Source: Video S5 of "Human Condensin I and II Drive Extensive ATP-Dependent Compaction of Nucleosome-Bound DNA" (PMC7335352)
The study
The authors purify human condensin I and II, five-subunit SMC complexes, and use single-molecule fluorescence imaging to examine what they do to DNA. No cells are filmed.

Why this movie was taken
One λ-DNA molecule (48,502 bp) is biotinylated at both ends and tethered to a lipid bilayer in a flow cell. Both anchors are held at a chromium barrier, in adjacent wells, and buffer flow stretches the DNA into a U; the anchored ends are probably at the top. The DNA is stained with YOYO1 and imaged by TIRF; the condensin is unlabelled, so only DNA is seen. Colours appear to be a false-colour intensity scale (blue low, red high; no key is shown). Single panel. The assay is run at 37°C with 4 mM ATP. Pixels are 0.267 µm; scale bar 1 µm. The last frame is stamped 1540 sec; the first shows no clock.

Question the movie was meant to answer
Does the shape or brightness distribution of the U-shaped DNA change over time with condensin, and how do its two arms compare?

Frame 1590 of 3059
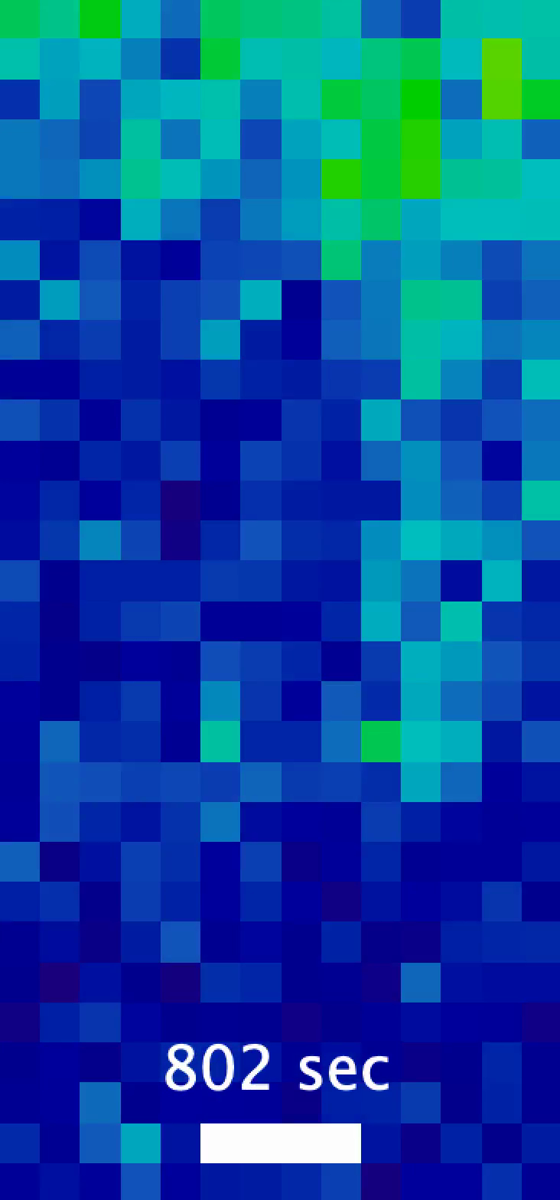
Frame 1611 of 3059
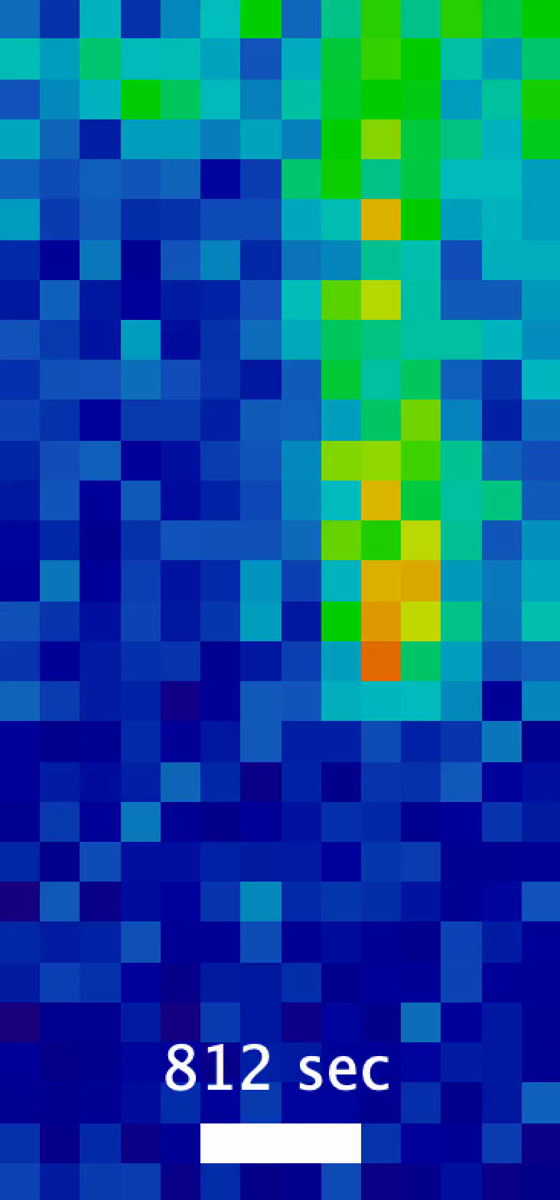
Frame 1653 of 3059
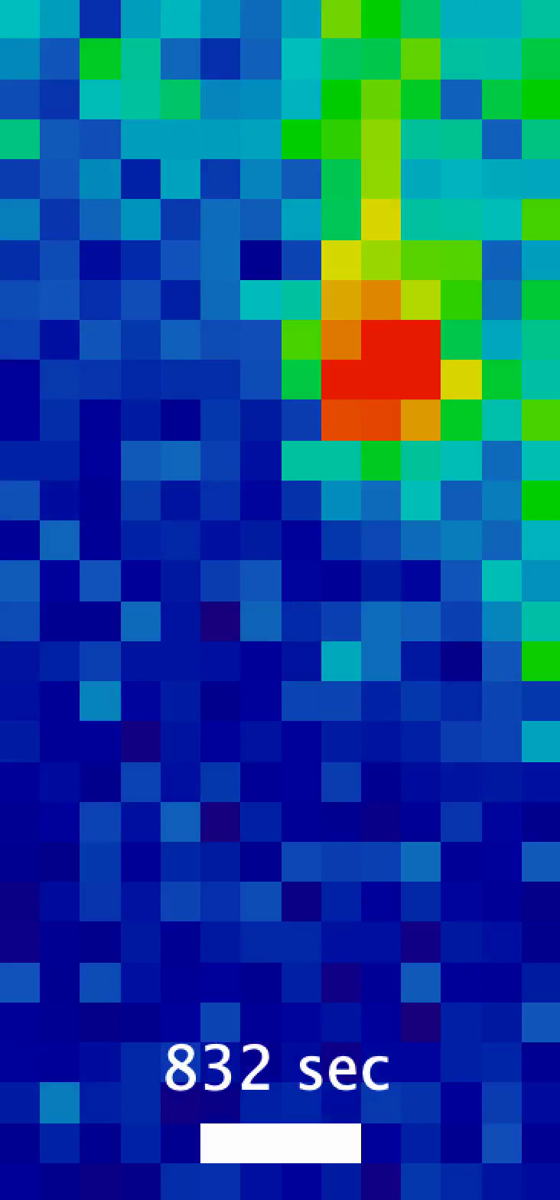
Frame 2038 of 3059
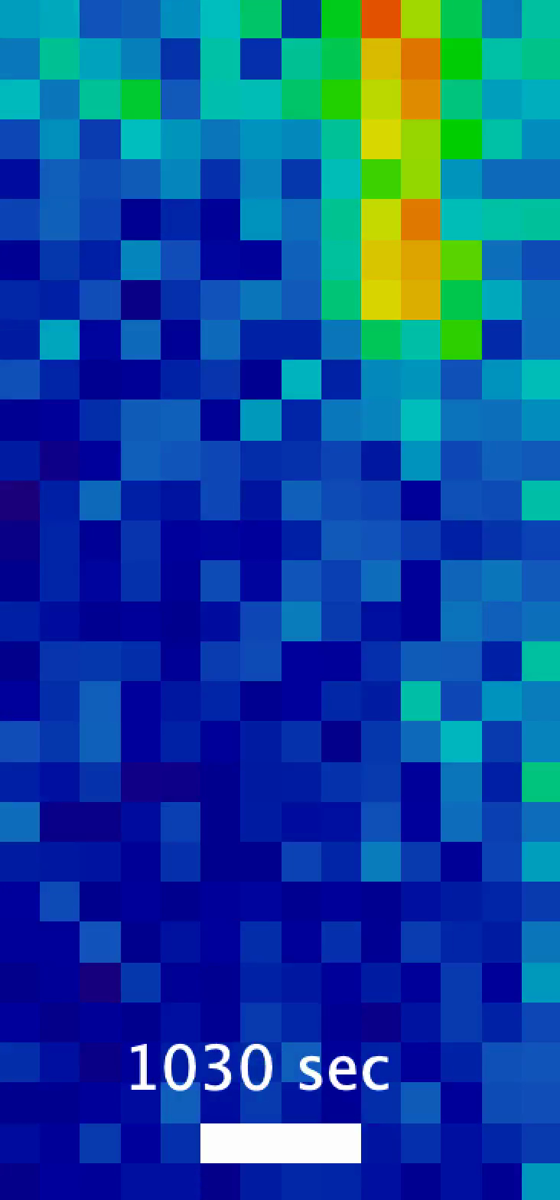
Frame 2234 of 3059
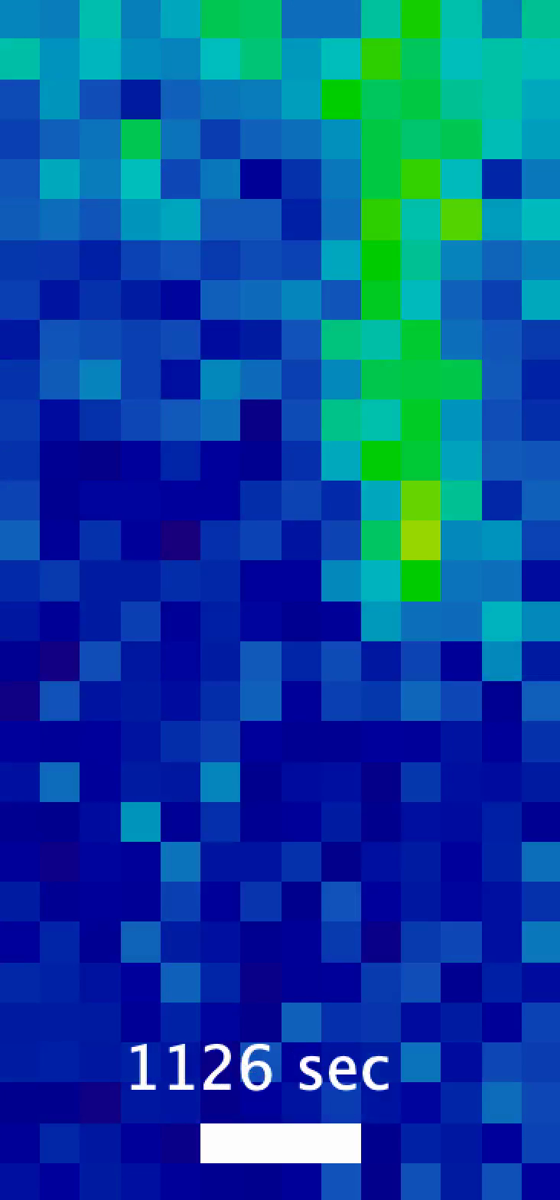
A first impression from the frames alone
The compacted molecule breathes but stops at a repeatable ceiling near 2 µm. Seen: during the 4-minute compact period the bend returns to within about 0.4-0.6 µm of the barrier (866, 914, 954-956, 1072-1078 sec) and between these pays out to about 1-2 µm (880, 924, 968, 1012, 1056 sec), not to the earlier 3.5-4 µm. Inference: part of the slack may be locked while a smaller reservoir is repeatedly gathered and released, giving roughly three length classes (about 0.5, up to 2, and 3.5-4 µm). A locked loop or set of bridges would set such a ceiling. The steady payout only begins after the ceiling is passed at about 1110 sec. Only a few swings were seen, so the classes are tentative.

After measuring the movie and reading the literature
Compacted DNA swings, but no fixed ceiling
In one DNA molecule pulled up against its anchor line by condensin, the free bend dips inward five times in four minutes, but it pays out to a different distance each time, much like the flow-stretched compacted DNA that the paper already describes.

In this movie one U-shaped DNA is drawn up to its anchor line at about 825-836 s, stays short for some four minutes, then lengthens. The first reader saw it 'breathe' up to a repeatable ceiling near 2 µm and proposed three length classes.

The breathing is real in this molecule. The tracked edge makes five inward dips, to 0.3-0.8 µm below the barrier band, all visible in raw frames. They are less special than they look: four of the five last only two samples, and runs that short also occur, rarely, in the extended state. What stands out is the slower wandering between dips and the one long dip at 1063-1078 s.

The ceiling is not supported. Between dips the edge settles at medians of 1.14, 1.81, 1.32, 1.21, 1.62 and 1.27 µm, and two of six excursions come near 2 µm. One component describes the lengths best, and random traces without a ceiling reach similar maxima at the main threshold. Against this, lengths are skewed short, the highest threshold gives a low maximum (P = 0.036), and the final payout pauses near 2.0 µm. A soft limit thus stays possible, but that payout starts near 1078 s, before the supposed ceiling is passed.

Why the edge moves is untested. The payout profile shows a bright base and a second maximum downstream, which suggests a held core with a loop or tail stretched by flow. The base is brighter in all five dips, yet total display brightness falls in all five and the colour scale saturates, so gathering of DNA cannot be separated from loss out of the TIRF field. Condensin is unlabelled, and flow was not varied.

The nearest known result is the source paper. It describes compacted loops extended by flow, draws them in Fig S2C-D on single-tethered DNA, names gradual reversals, and leaves slippage out of its plots. Fig 5 shows only snapshots, and Fig S5 shows extended U shapes in controls without active condensin. Video S6 has plateaus at other lengths, so 0 of 4 other movies share the ceiling. Gradual loop shrinkage is reported for Smc5/6, and reversible compaction for yeast condensin.

I judge this an ordinary case of known reversible compaction under flow. Only the length record of five dips in one molecule is left as new.

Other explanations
1. A locked loop or bridges set a fixed ceiling, with a small reservoir cycling: about 10%. For: skew to short lengths, low maximum at one threshold (P = 0.036), pause near 2.0 µm during payout. Against: plateaus 1.1-1.8 µm, 2 of 6 maxima near 2 µm, one component preferred.
2. Active condensin reeling and slipping, with plateaus set by the number of engaged complexes: about 35%, overlapping with the best explanation. For: multi-sample plateaus and recurrent inward moves. Against: condensin unlabelled.
3. Passive fold-back or lifting out of the TIRF field: about 25%, also overlapping. For: total brightness falls in 5 of 5 dips; short retractions of one or two samples also occur in the extended state. Against: base brighter in 5 of 5 dips, though saturation weakens this; the 1063-1078 s dip is long.
4. Field-wide flow pulse or focus drift: about 8%. A neighbour at the right edge is bright at 840-875 s, including the 860 and 866 s frames, but over the whole period it does not follow the edge (rho = 0.19, p = 0.08). The neighbour is cut by the frame, so this test is weak.
5. Tracking dropout: under 5% for the five dips, all seen in raw frames.

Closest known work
PMC7335352 (source, opened) is nearest: flow-extended compacted loops, gradual reversals and slippage in the same assay family. Left as new: a length trace of five dips in one compact U-shaped molecule.
PMC10132971 (Smc5/6, passages opened): loops plateau, then release in one step (39%) or shrink gradually (32%). Same plateau and gradual release; different complex, no repeated dips in the passages read.
PMC5709735 (yeast condensin tweezers, passages opened): compaction is reversed by force and resumes; cites spontaneous reversal for Xenopus condensin I. No flow-stretched loop in the passages read.
PMC7316503 (Xenopus extract, passages opened): loops stretched by flow; extrusion stops at a tension-dependent size. No oscillation in the passages read.

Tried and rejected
Three length states; ceiling against AR(1) surrogates and four thresholds; steady drift of the envelope (-0.05 to -0.14 µm per 100 s); neighbour-driven swing (weak test); repeated decoded frames (none). My earlier claim that base brightening shows gathering was withdrawn after the dip-by-dip test, as was the claim that the extended state has no correlated motion. The automated edge for the Video S1 kymograph was unreliable before compaction, so S1 is judged by eye.

